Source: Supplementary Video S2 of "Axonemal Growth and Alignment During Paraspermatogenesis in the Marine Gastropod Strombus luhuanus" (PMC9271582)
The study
The authors examine how parasperm (non-fertilizing sperm made alongside fertile eusperm) form in this marine snail, how their axonemes are arranged, and how they move. A mature parasperm is a large cell with many globular bodies and two lateral undulating membranes containing many axonemes. The authors call the round end anterior and the flattened, streaked end posterior.

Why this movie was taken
It is one of the recordings of parasperm motility. Mature sperm from the sperm duct, which holds both eusperm and parasperm, were diluted in artificial seawater on a BSA-coated slide. Single-panel differential interference contrast, no fluorescent marker, untreated. Recorded at 200 frames per second; by the legend, playback is real time to 2.06 s, then 0.15× speed to 10.00 s. No clock is printed. Scale bar 20 µm.

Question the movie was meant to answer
Which way, if any, does the parasperm travel, and how do waves move along its undulating membranes?

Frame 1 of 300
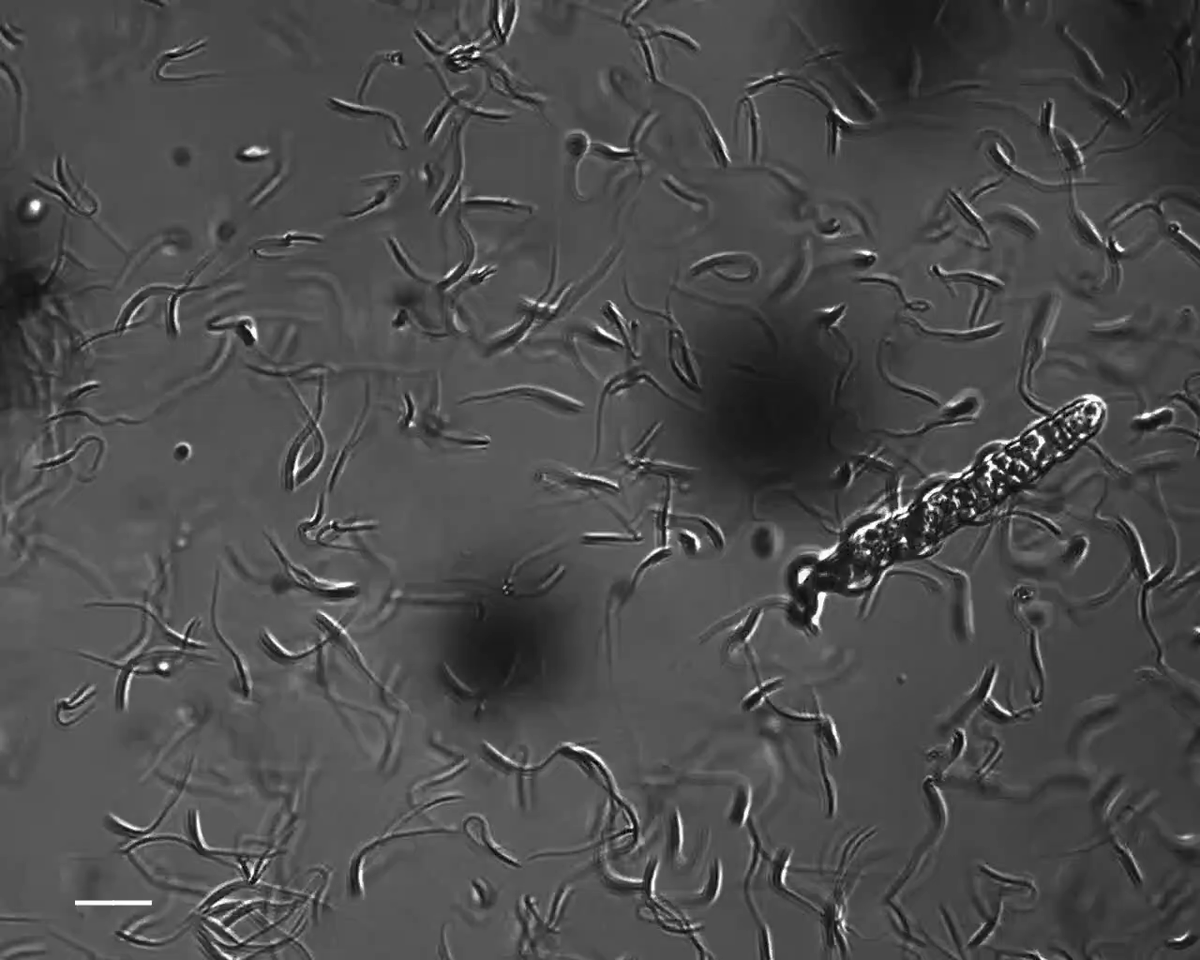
This snail makes two kinds of sperm, and both are present here in diluted duct contents. The eusperm, which fertilize eggs, are the many slender threads around the large cell, each normally driven by one flagellar axoneme. The single parasperm is a non-fertilizing giant, roughly 95 µm long by the scale bar. Its interior is packed with refractile globular bodies, which give the coarse grain along its trunk. Its blunt, rounded end fits the anterior as the authors define it, while the opposite end narrows into a bent, folded tip that is probably the flattened posterior.

In a mature parasperm, two lateral undulating membranes carry many axonemes. Dynein motors slide the microtubule doublets of each axoneme to bend it, and neighbouring axonemes must bend in near synchrony for a wave to run along the membrane. Thrust usually opposes the direction of a smooth wave, so wave direction and cell displacement together test how this cell swims.

The parasperm is intact and its outline is scalloped along the flanks, as expected if the membranes are bent into waves. The kinked posterior suggests flexibility or active bending, but one frame cannot establish beating, wave direction or travel. Its function is also untested here; in other animals, proposed roles for parasperm include transporting or assisting eusperm.

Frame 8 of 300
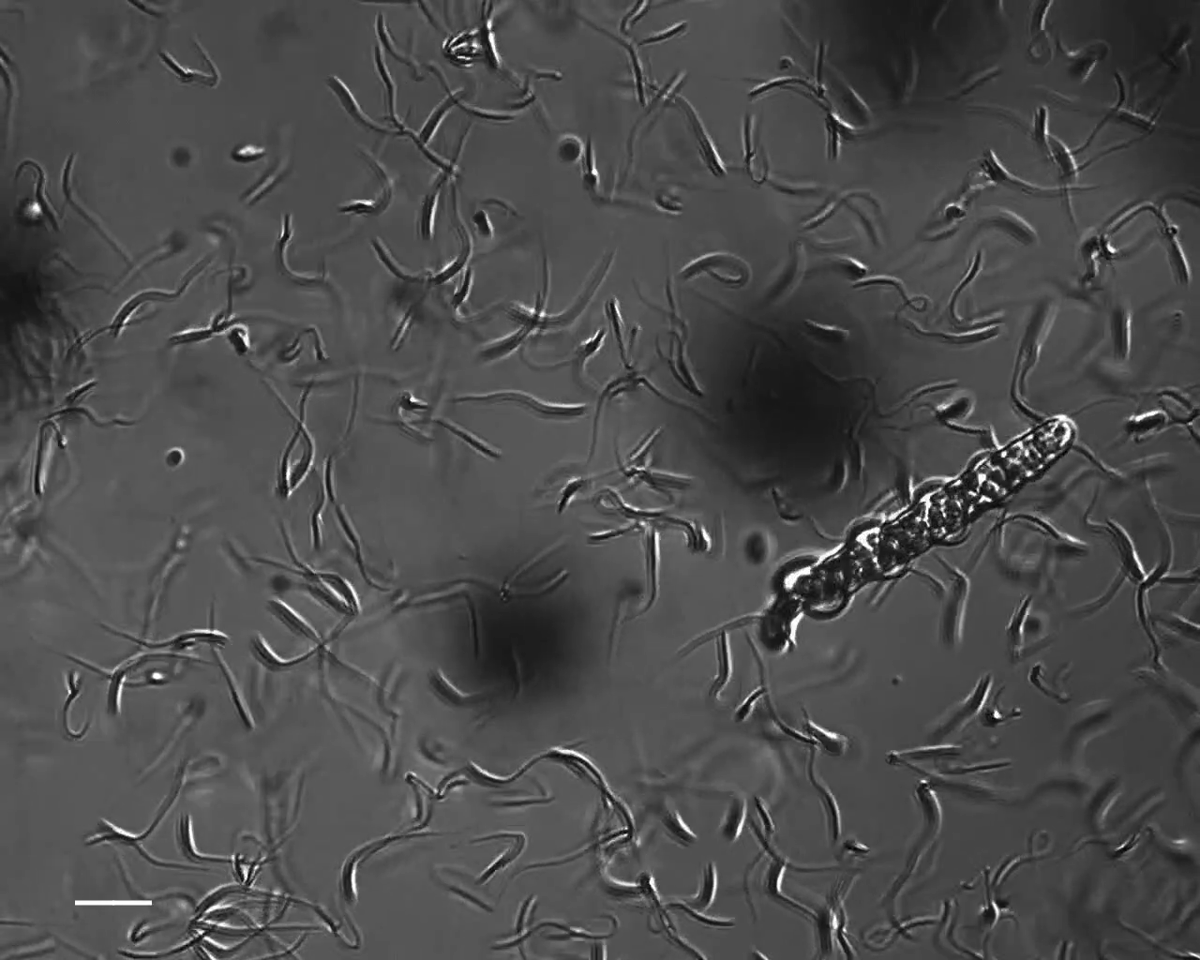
The parasperm is swimming, and its narrow, bent end leads. Both ends shift together by about 10 µm along the cell's long axis toward the presumed posterior, so the whole cell travels rather than stretching or contracting. Several neighbouring eusperm, including one beside the blunt anterior, stay nearly in place as it slides past. That excludes stage drift but not a current, because eusperm stuck to the slide would hold their places in moving water. At roughly 30 displayed frames per second, this took about a quarter of a second, giving an approximate speed of 40 µm/s.

The flank scallops and the lobes near the leading end change from frame to frame, so the undulating membranes are actively beating, which the first frame could not show. Dynein-driven bending of their many axonemes is the likely motor. If these are smooth waves, posterior-first travel predicts that they run from posterior to anterior, but the crests move too far between displayed frames to follow reliably. Many eusperm also change shape or position, so fertile sperm are active too.

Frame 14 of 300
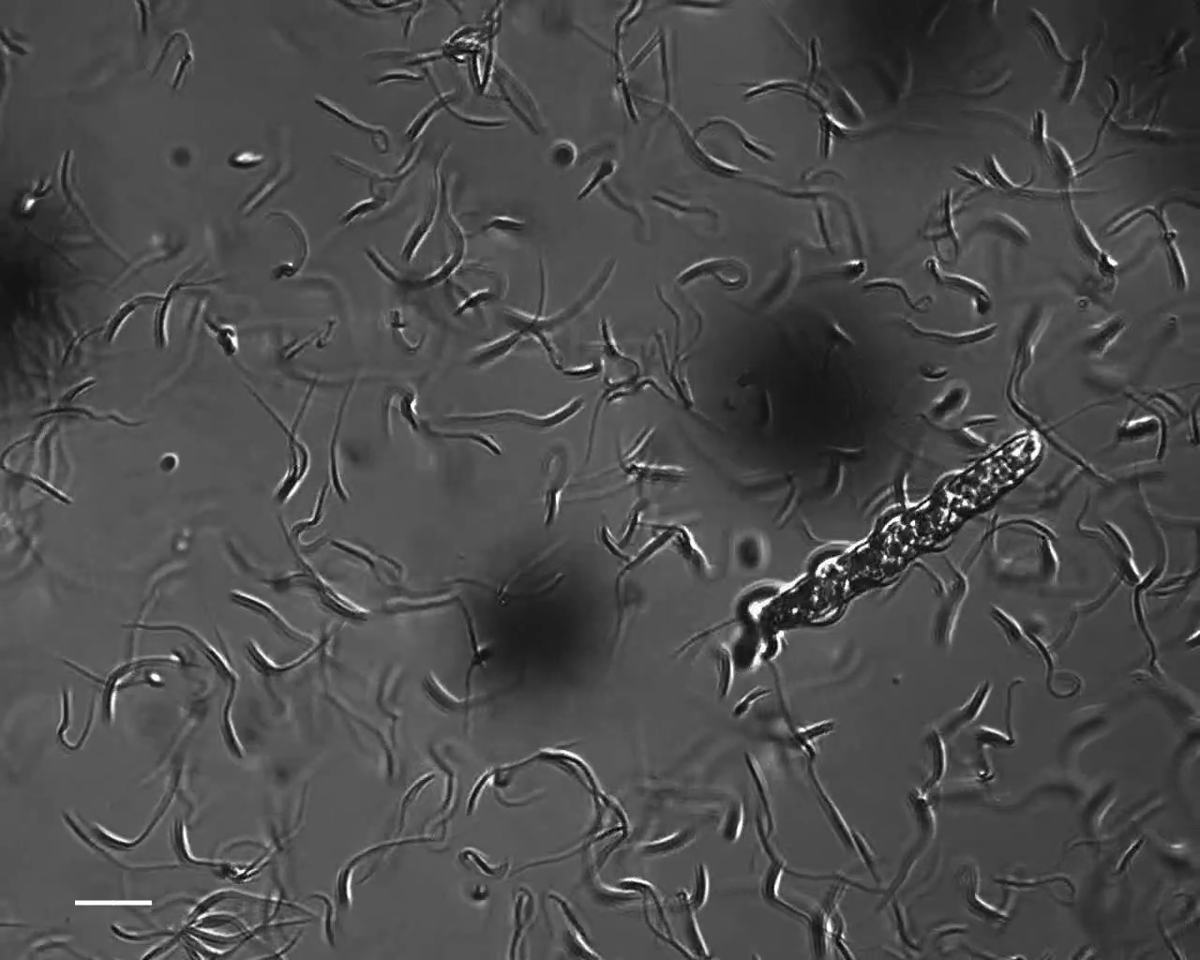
The parasperm keeps swimming steadily with its narrow end leading. The whole cell advances another 9 µm or so in about 0.2 s, close to 45 µm/s, while anchored eusperm beside its trunk and blunt end hold their places. The trunk keeps its length and straightness, so propulsion comes from the membranes rather than from body contraction.

Near the leading tip, the same sequence of bulging, curling and folding returns about every third displayed frame. The kinked tip is therefore part of a repeating beat, not a fixed deformity, and this regularity suggests that the many axonemes bend in coordination.

The bulges appear to step toward the leading tip, which would give about 10 Hz. At this sampling, though, a wave running the opposite way at about 20 Hz, or faster waves, would look the same. The backward wave expected from smooth-wave propulsion is thus neither confirmed nor excluded; the slowed section should separate these possibilities.

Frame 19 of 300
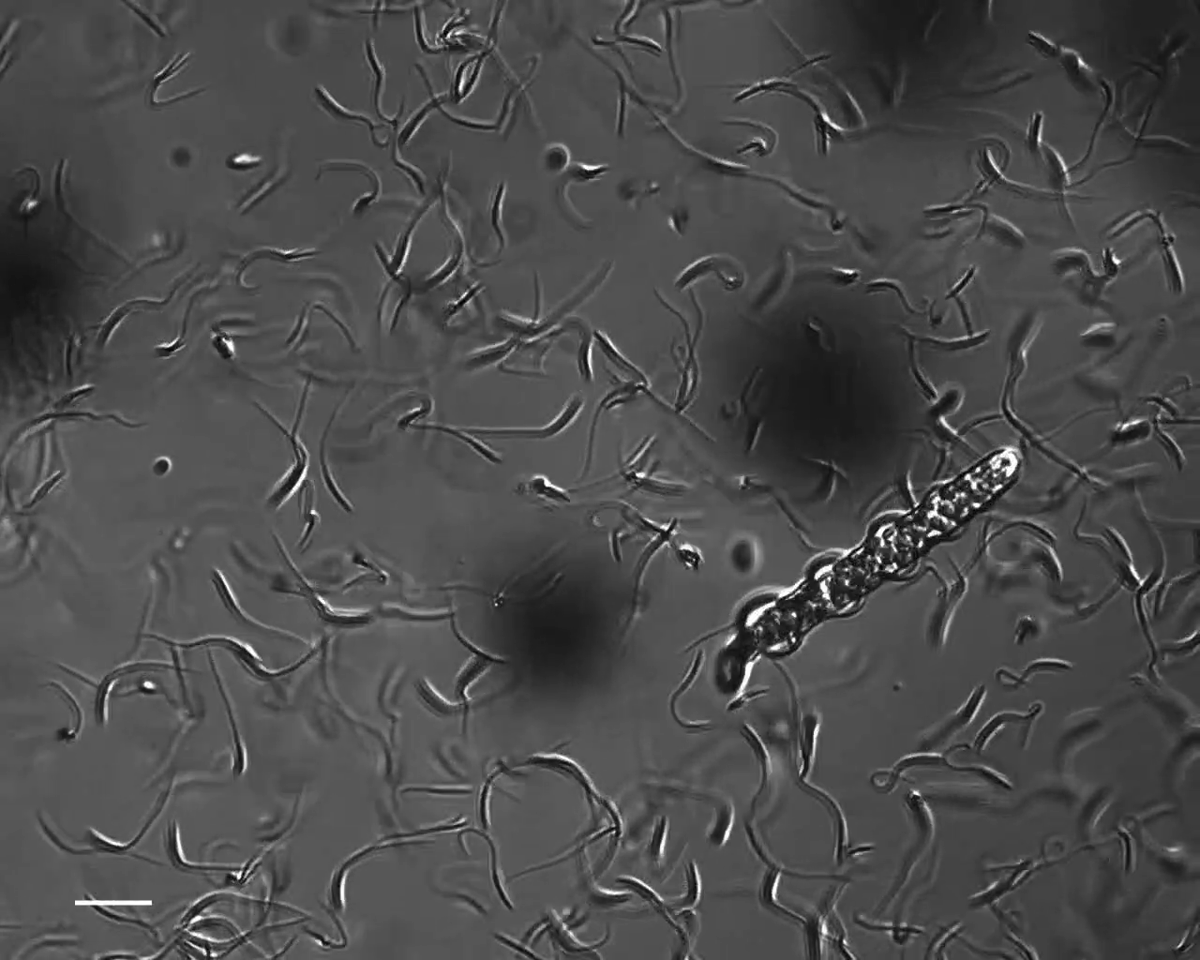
The parasperm keeps up its steady swim with the narrow end leading, and the beat repeats closely. Both ends advance together by about 8 µm in roughly 0.17 s, nearly 47 µm/s, so thrust and viscous drag remain balanced over several cycles. The tip bulges, curls and straightens twice, returning to nearly the same shape every third displayed frame. Such regularity suggests the axonemal dyneins are cycling in coordinated groups.

The waves are not equally strong along the cell. Bulges about 22 µm apart are broad near the leading end and shallow toward the blunt anterior, so the membranes may have greater freedom to bend posteriorly. Many bulges have partners on the opposite flank, but the pairing does not hold. Three frames later, bulges on one flank lie slightly nearer the leading tip, while those on the other lie a few micrometres nearer the blunt end. The two membranes therefore probably keep slightly different rhythms. The apparent movement of crests toward the leading tip is still ambiguous because of the sampling.

Eusperm beside the trunk bend but are left behind, so none is visibly being carried. This does not rule out transport under natural conditions.

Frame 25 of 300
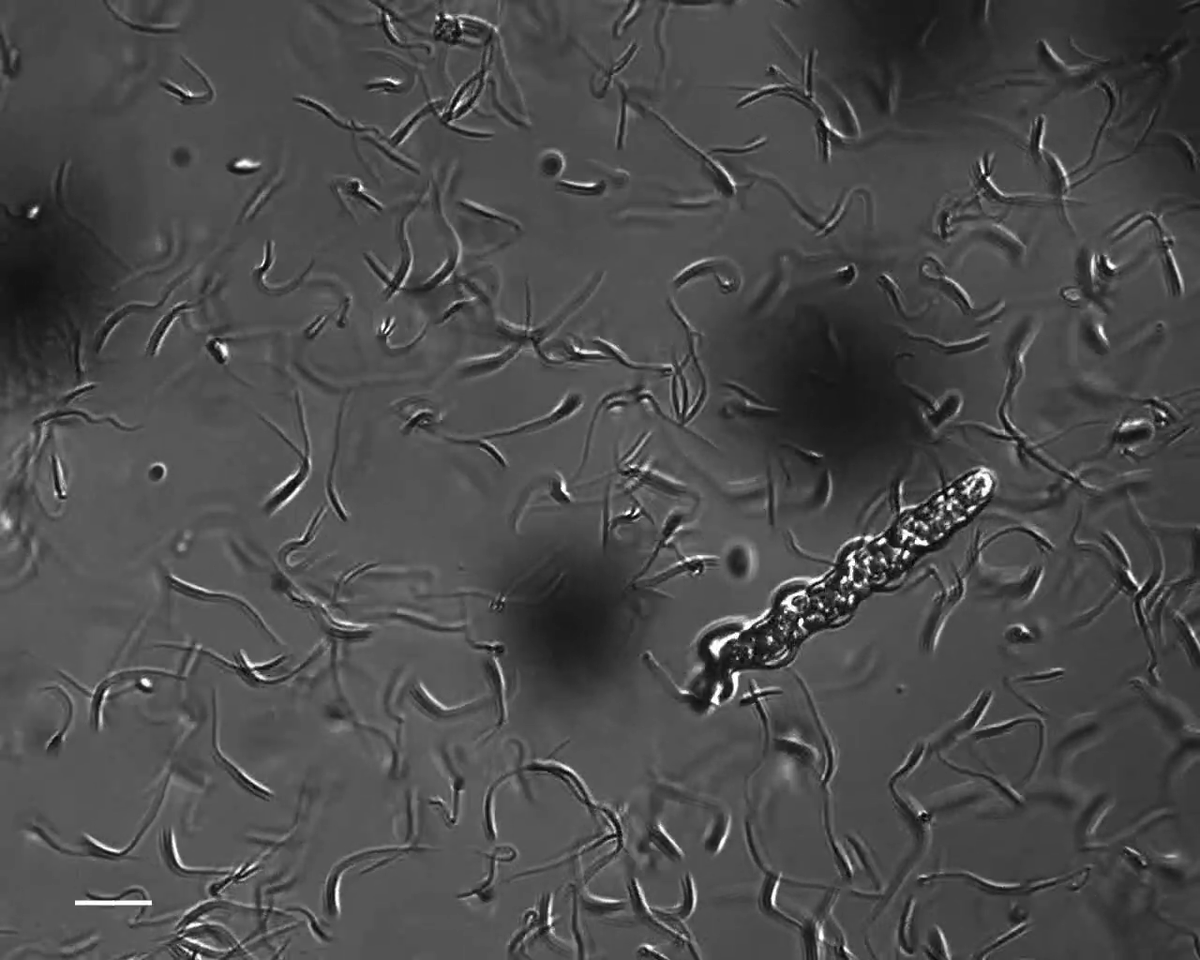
The parasperm sustains its swim with the narrow end leading. Both ends advance about 9 µm in 0.2 s, or 44 µm/s, and the trunk neither shortens nor turns, so its undulating membranes are still delivering steady net thrust.

The posterior beat again recurs about every third displayed frame, but the two membranes miss an exact match in opposite senses. At successive recurrences, the large shoulder bulge on one flank lies 1.5–2 µm closer to the leading tip, while bulges on the other flank lie about 2 µm closer to the blunt end. The membranes therefore probably beat at slightly different rates, one on either side of the 10 or 20 Hz estimated earlier. For the flank with the large bulge, that means slightly above 10 Hz if waves travel toward the leading tip, or slightly below 20 Hz if they travel backward; the other flank is the reverse. Wave direction remains unresolved.

One flexing eusperm stays close to the advancing tip and now overlaps it, unlike those passed beside the trunk. It may be pushed, weakly attached or swimming on its own, so this brief contact is not evidence of transport.

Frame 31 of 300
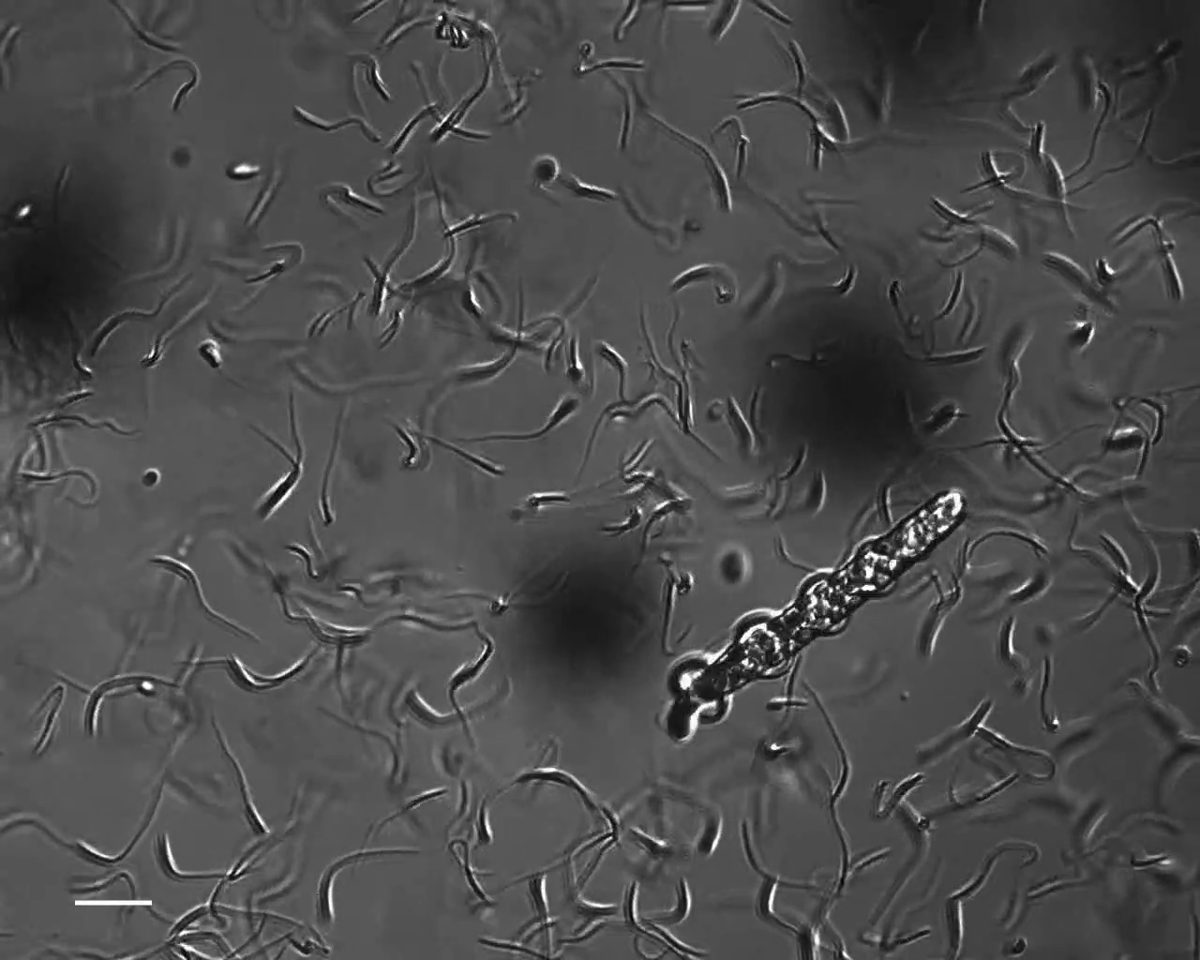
The parasperm holds its course and pace with the narrow posterior leading. Its blunt end advances about 9 µm in 0.2 s, again close to 45 µm/s, while the trunk keeps its length, so the membranes still supply nearly constant thrust.

The large shoulder bulge returns about every third displayed frame and sits slightly nearer the tip by the end, while bulges on the opposite flank again slip toward the blunt end. This supports two membranes with beats on either side of 10 or 20 Hz, but still cannot give wave direction.

The extreme tip repeats less faithfully than the shoulder. It stretches into a narrow projection midway through the interval, then reforms as a rounded lobe. The flattened posterior may be twisting or bending out of plane as waves reach its free end, although an overlapping eusperm could contribute to the projection.

The eusperm that touched the tip can no longer be distinguished there, so sustained attachment or transport is not supported. Another flexes close by but stays behind as the parasperm advances.

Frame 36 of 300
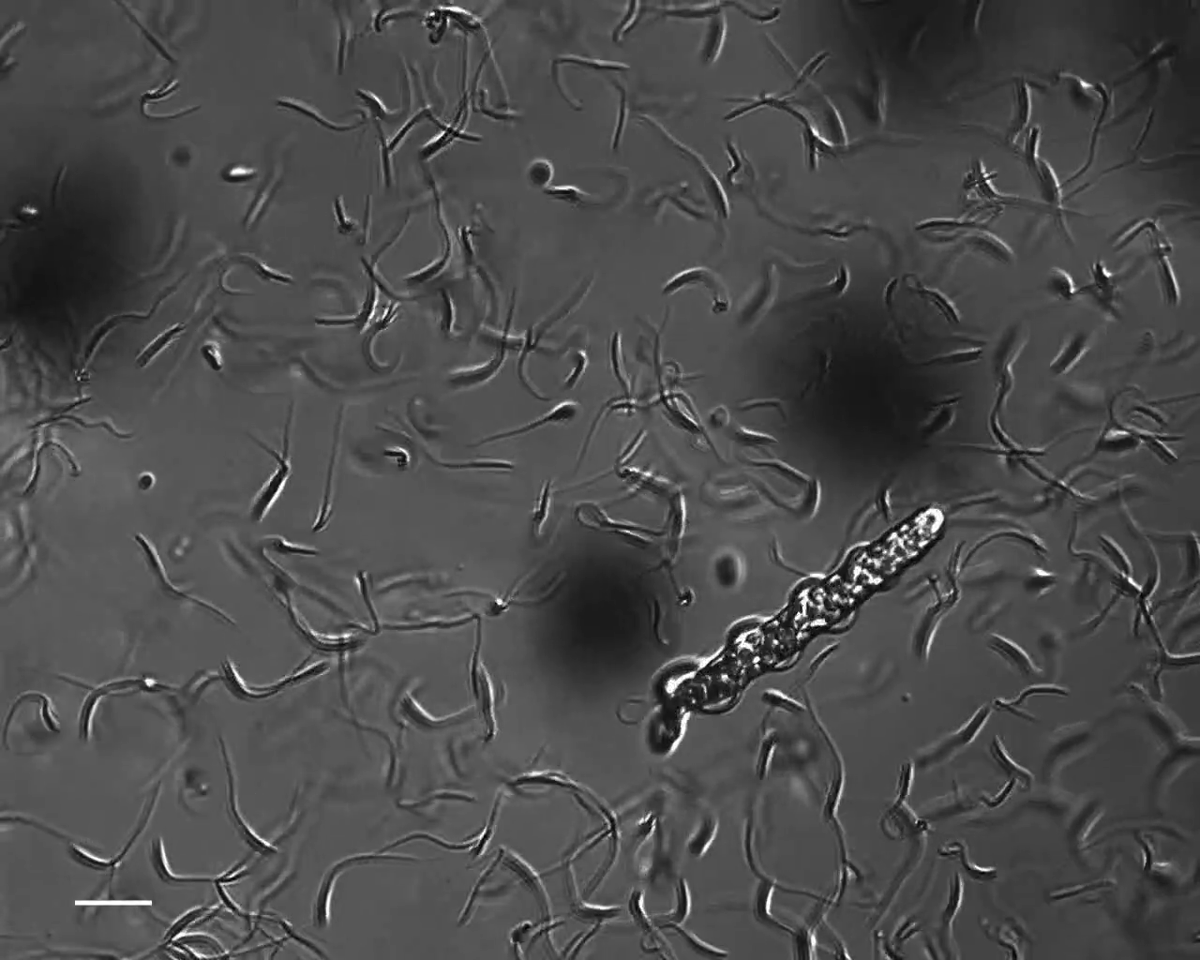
The parasperm is still swimming narrow end first under nearly constant membrane thrust. Both ends advance about 7 µm in 0.17 s, close to 42 µm/s, with little change in trunk length.

The posterior membranes complete nearly two more apparent cycles: a broad shoulder bulge gives way to a sharper one at the neck, then to a rounded lobe at the tip, before the shoulder bulge re-forms almost where it was. Bulges on the opposite flank recur about 2 µm nearer the blunt end. Within each membrane the dyneins of many axonemes therefore seem to keep time, but the two membranes need not share one rhythm. Wave direction is still undecided.

A fine, curved filament now shows intermittently beside the leading tip, finally as a small loop. It is probably part of a eusperm, perhaps the one lost from view earlier, and stays near the tip over a few micrometres. That weakly reopens the possibility of attachment, though pushing or chance overlap would look the same. Other eusperm beside the trunk keep flexing and are left behind.

